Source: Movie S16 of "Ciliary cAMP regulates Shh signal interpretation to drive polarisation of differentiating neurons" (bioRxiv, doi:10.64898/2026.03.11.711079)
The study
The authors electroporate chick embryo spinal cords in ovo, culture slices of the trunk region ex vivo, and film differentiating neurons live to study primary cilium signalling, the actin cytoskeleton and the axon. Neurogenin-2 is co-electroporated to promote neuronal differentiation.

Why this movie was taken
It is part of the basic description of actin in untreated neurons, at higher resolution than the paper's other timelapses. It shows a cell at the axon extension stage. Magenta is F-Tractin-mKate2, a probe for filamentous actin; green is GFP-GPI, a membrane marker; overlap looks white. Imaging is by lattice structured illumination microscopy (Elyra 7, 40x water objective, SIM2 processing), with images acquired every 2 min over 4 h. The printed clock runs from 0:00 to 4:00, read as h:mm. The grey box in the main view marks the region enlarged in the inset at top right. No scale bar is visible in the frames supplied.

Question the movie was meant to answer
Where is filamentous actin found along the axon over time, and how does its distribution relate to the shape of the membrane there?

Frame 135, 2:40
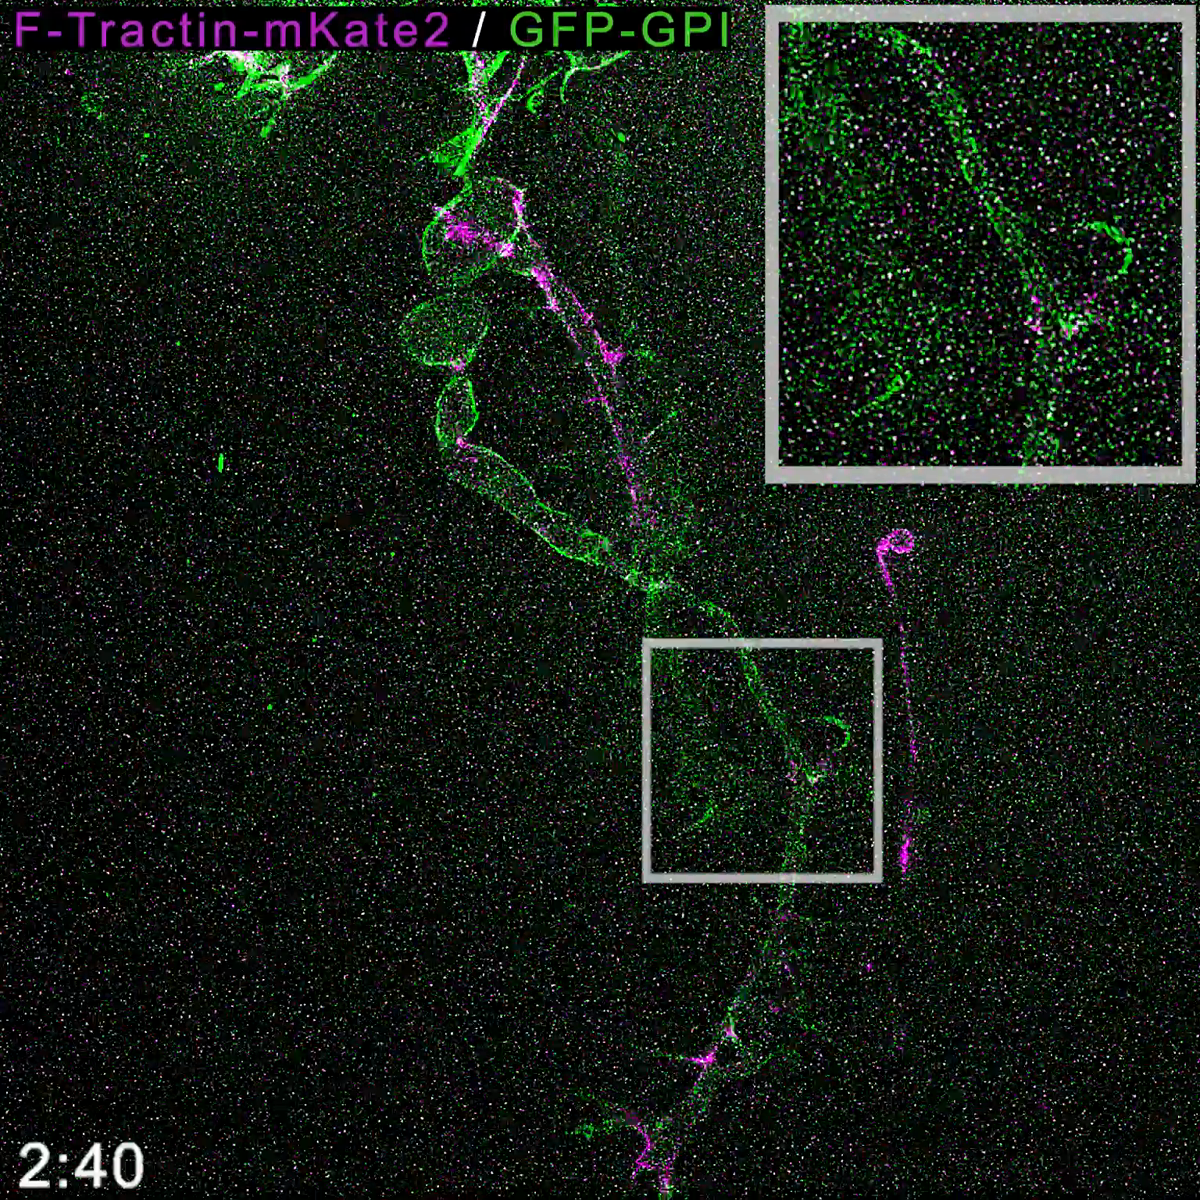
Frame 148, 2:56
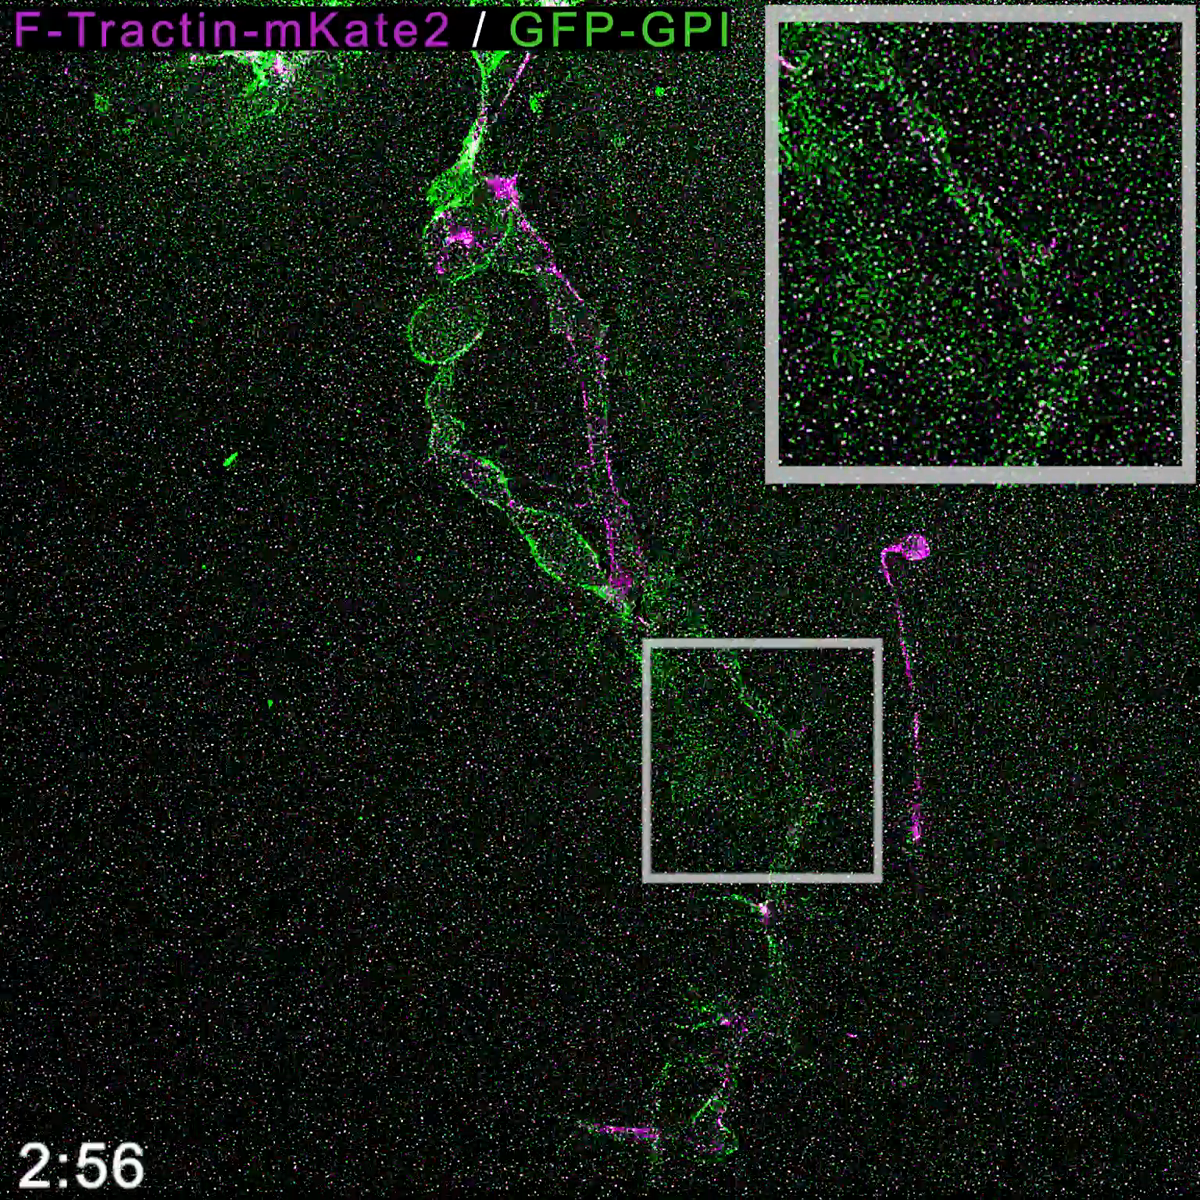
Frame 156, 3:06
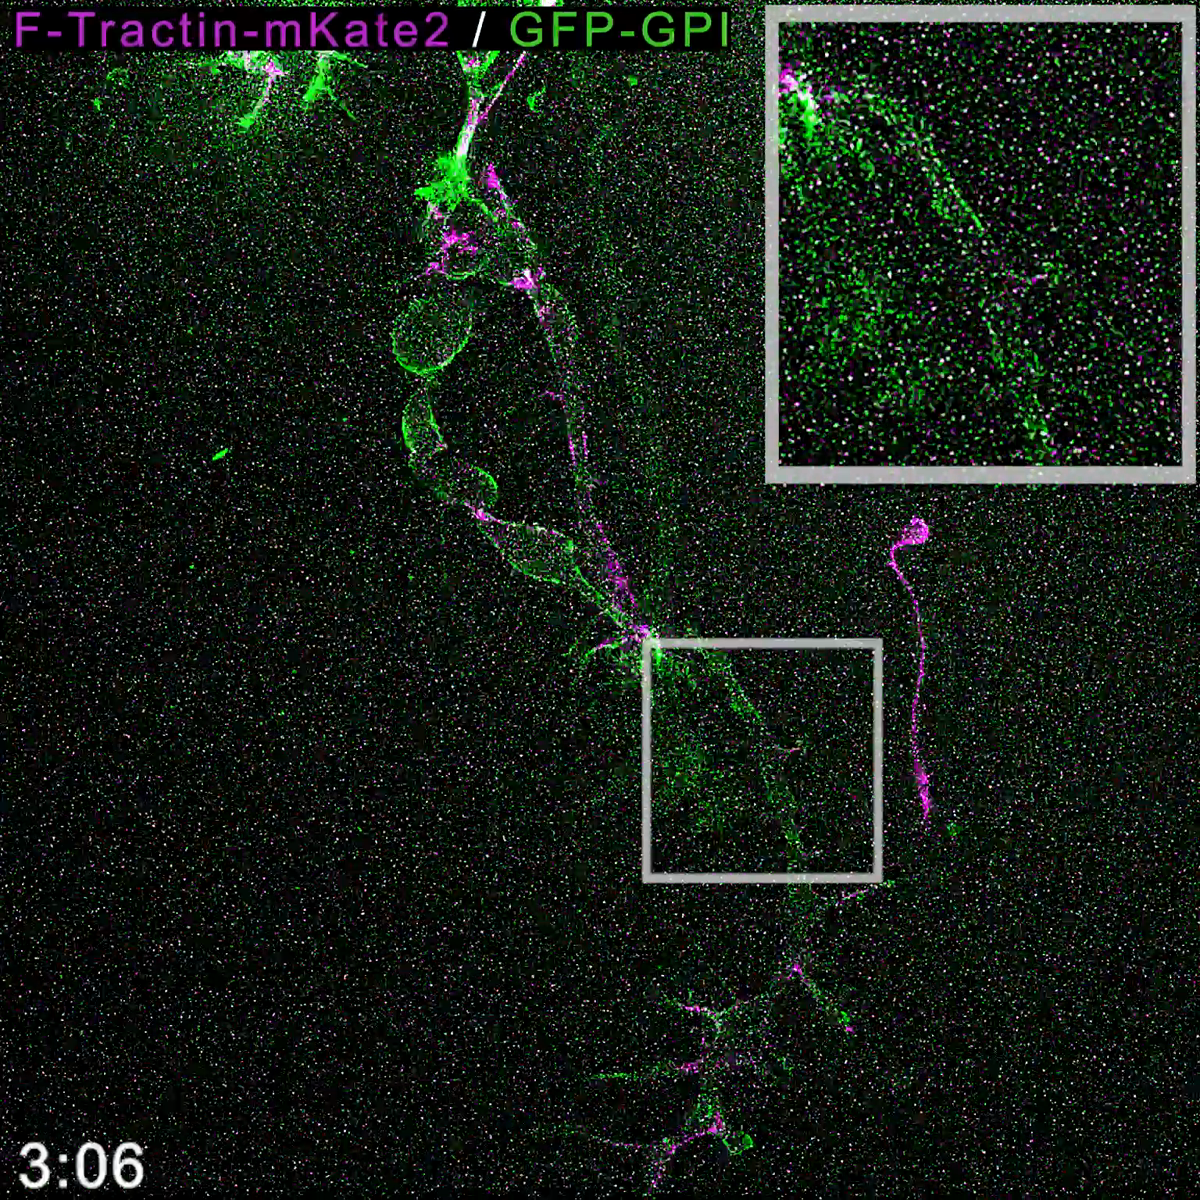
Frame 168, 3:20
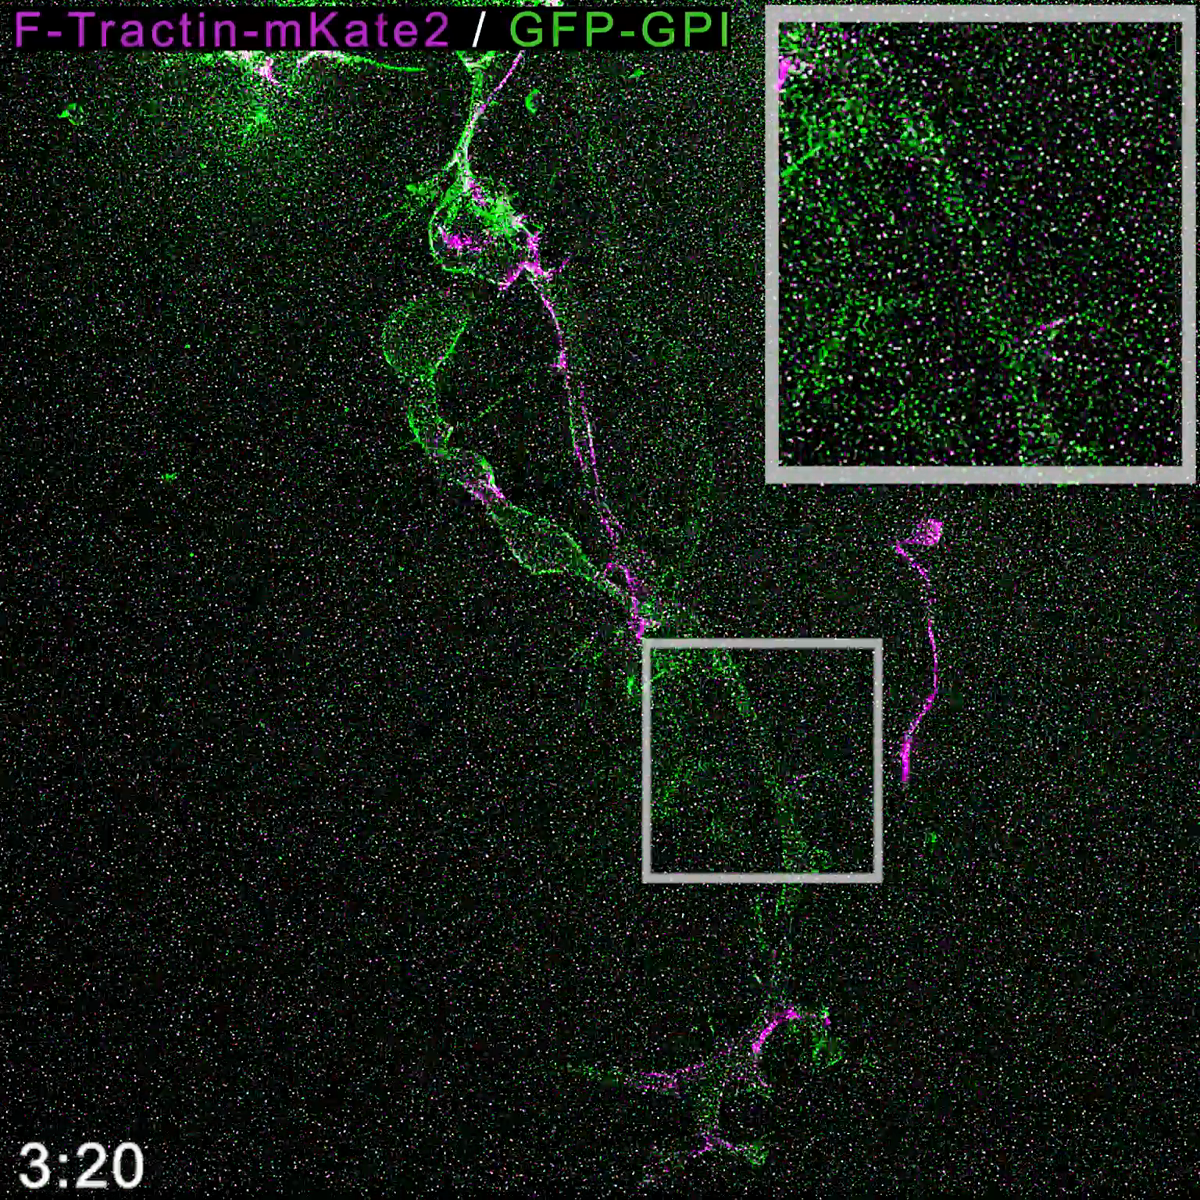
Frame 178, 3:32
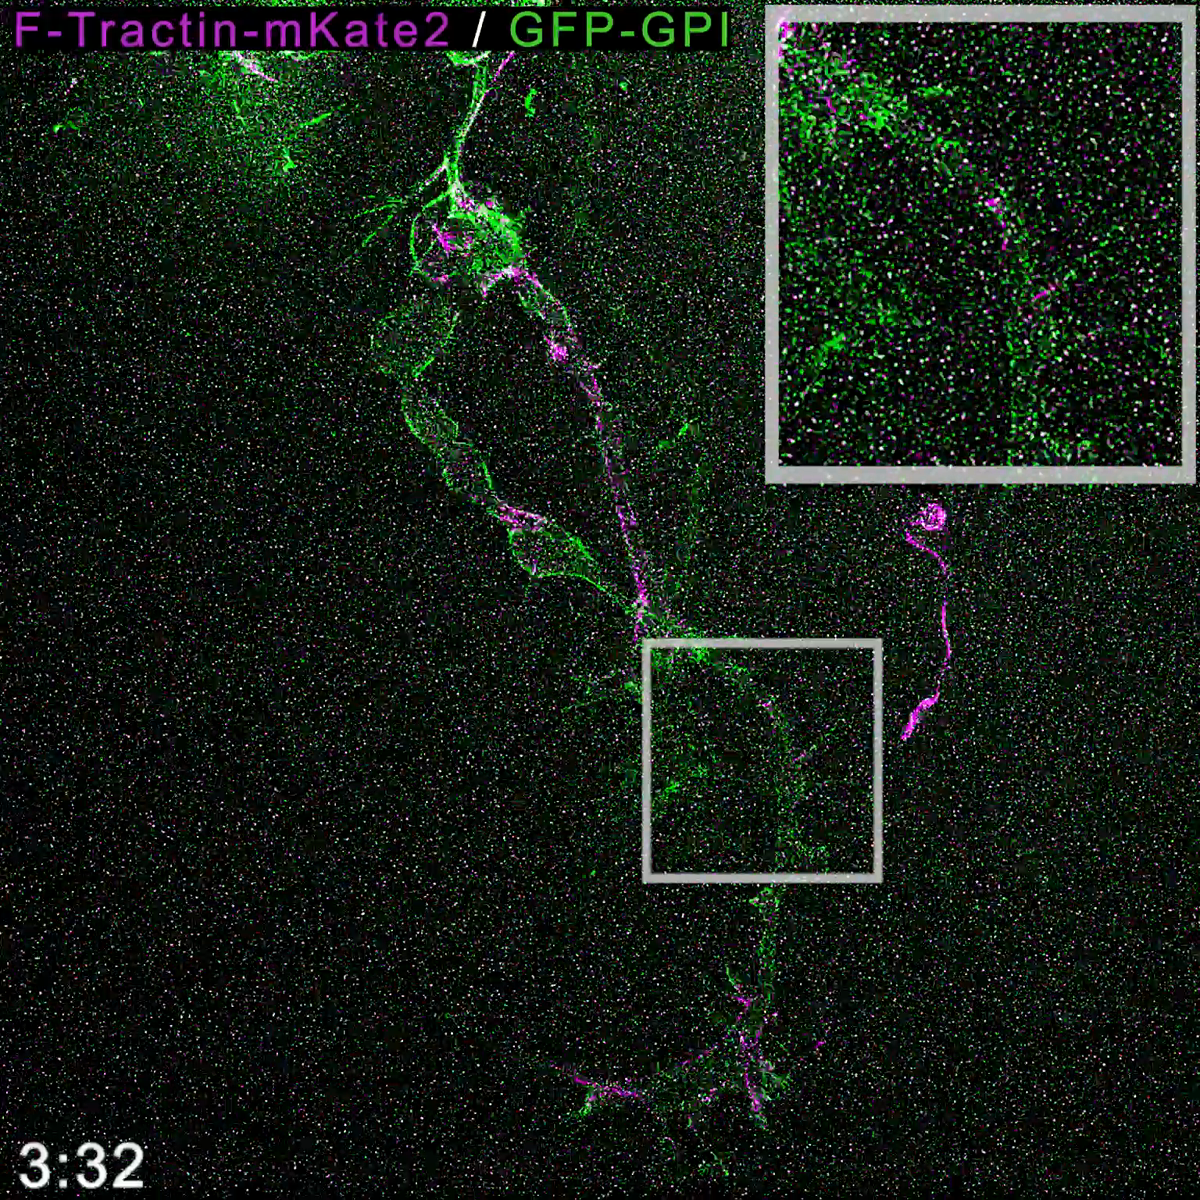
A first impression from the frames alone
F-Tractin-marked constrictions appear in succession further along the proximal axon, like a slow peristaltic squeeze. Seen: F-Tractin marks the neck next to the round body and the next neck at about 2:36-2:44. It forms a dense patch behind the main swelling at 3:10-3:18, lies at the swelling's entrance by 3:28-3:32, and marks a pinch near the second bend at 4:00. The bulge just cell-bodyward shrinks while the 3:10 patch is dense, and that constriction widens once its F-Tractin weakens. Established: cortical actomyosin can control axon calibre, and calibre can expand around large cargo. Inference: a contractile zone that is repeatedly re-formed further out could push cytoplasm or organelles into a newborn axon. The notes treat the pinches one by one; their order along the shaft over more than an hour is the less expected part. Some foci (around 3:48) lie close to earlier ones, so the progression is not perfect.

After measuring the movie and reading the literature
Axon bulge moves outward; actin pinches do not
In one young chick neuron, actin gathers at narrow necks along the axon and a bulge shifts outward once in about 25 minutes, but the actin-marked necks return to the same places instead of marching outward like a peristaltic squeeze.

The question was whether actin-marked pinches form further and further out along a newborn axon, like a slow peristaltic squeeze. The decisive tests (3D stacks, cytosolic filler, myosin label, acute blebbistatin) cannot be run on this file, so cause and true volume stay open. What can be tested goes against a succession: this is one axon with five actin episodes.

I straightened the axon in every distinct image from 1:10 to 4:00 and made kymographs of width and F-Tractin from the neck under the round body. The foci are far above background and the baseline does not drift. The base neck (2:35-2:46) and a second neck 8 um out (2:38-2:47) light up almost together. The other three of five episodes all sit about 15-17 um out: 1:31-2:01, 2:58-3:32 and 3:44-4:00. The first is an hour before the reader's window. Between 2:59 and 3:16 the brightest patch moves toward the cell body, keeping its distance to the main swelling. These late pinches may be one neck carried with the swelling; with no fiducial that is inferred.

Actin's role is mixed. Against it: whole-shaft correlation lies inside the null, and the base neck narrows before its actin peak and stays narrow after actin goes. For it: bright foci lie at narrower places, the second neck narrows with or shortly after actin, the 15 um site widens as its first episode fades, and the bead shrinks as the 3:00 patch forms, though it grows again at the patch's peak.

One outward event is seen. Between about 2:28 and 2:55 the proximal bulge thins and the shaft past the bend widens; summed squared width goes from 341 + 103 to 194 + 230, with totals within about 15% over four settings. It is visible by eye. Distal filling begins before base-neck actin rises. These are 2D widths and another neurite overlaps the distal end.

Of five other movies none shows an outward order, but only S15 is a measured test. The paper describes shaft accumulations and links them to protrusions; Fig 4B marks one at the soma neck. I found no mention of necks or bulges in the text, Fig 4, S4 or S5.

The nearest paper opened describes outward-moving actin waves that widen neurites (PMC4805541); here foci recur at necks and do not travel outward. Myosin-II control of axon diameter is also known (PMC7105375). I commit to bead-and-neck remodelling with mainly secondary actin (about 60%); a local squeeze at fixed necks is the main rival (about 25%), a travelling wave about 3%.

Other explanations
1. Local actomyosin squeeze at fixed necks (base and second neck 2:35-2:47, perhaps s~150 around 3:00) that helps move contents. For: position behind the moving bulge, second-neck lag, bead shrinking at patch onset, some re-widening on actin loss. Against: distal half-filling at 2:31-2:35, as base F-Tractin only begins to rise; base neck stays narrow without actin; no myosin or flow marker. About 25%.
2. Repeated peristaltic wave progressing outward (reader's claim). For: the 4 onsets after 2:30 have a positive, non-significant trend. Against: near-simultaneous first necks, earlier use of s~150, inward motion of the patch, distance to the swelling kept. About 3%.
3. Pearling from osmotic stress, phototoxicity or tension as the main cause. For: bead-and-neck shape, 4 h of illumination. Against: the tip keeps active filopodia and beads reshape rather than multiply. About 10%.
4. Artefact (focus, projection, crossing neurites). From about s = 240 another neurite overlaps and no z-stack is available; widening at s~170-240 is visible by eye and at four thresholds. About 2% for the whole event; its size is uncertain.

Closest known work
Nearest opened: PMC4805541 (passages). F-Tractin actin waves migrate from cell body to neurite tips and transiently widen the shaft, with more volume in and behind the wave. Same: F-Tractin, a neurite shaft, calibre change linked with actin. Differs: there actin travels outward and lies at widenings; here foci recur at necks and do not travel outward. 
PMC7105375 (opened, passages): myosin II in the actin-spectrin skeleton sets axon diameter (blebbistatin 1.3-fold, calyculin 0.8-fold). Same: actomyosin and calibre. Differs: measured on actin rings, no discrete necks or moving bulge.
PMC5660205 (abstract only): circumferential tension in Drosophila axons, coupled to axial tension.
PMC6131297 (abstract only): review of calibre fluctuation and axon swelling.
PMC5532600 (abstract only): dilation or swelling of the proximal leading process in migrating cortical neurons; a similar swelling, different process.
PMC13538037 (abstract only): soma-initiated periodic actin programme in polarisation.
Left as new: one description, in one axon, of an outward bulge shift with actin foci at recurrent necks.

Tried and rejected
Outward ordering of foci: not supported. Whole-shaft actin-width coupling at three thresholds with a shift null at zero lag: nothing above null; small negative values at +2 to +12 min were not null-tested. Per-neck lead/lag: base neck against actin-first, second neck for it, s~150 near zero; the base-neck width window includes part of the round body. 'Bead shrinks while the 3:10 patch is dense': holds at patch onset (2:58-3:02), reversed at the peak (3:10-3:17). 'Constriction widens once actin weakens': seen at 3:34 and 2:03-2:11, not at the base neck. Bleaching, background and repeated frames checked. S15 compared.

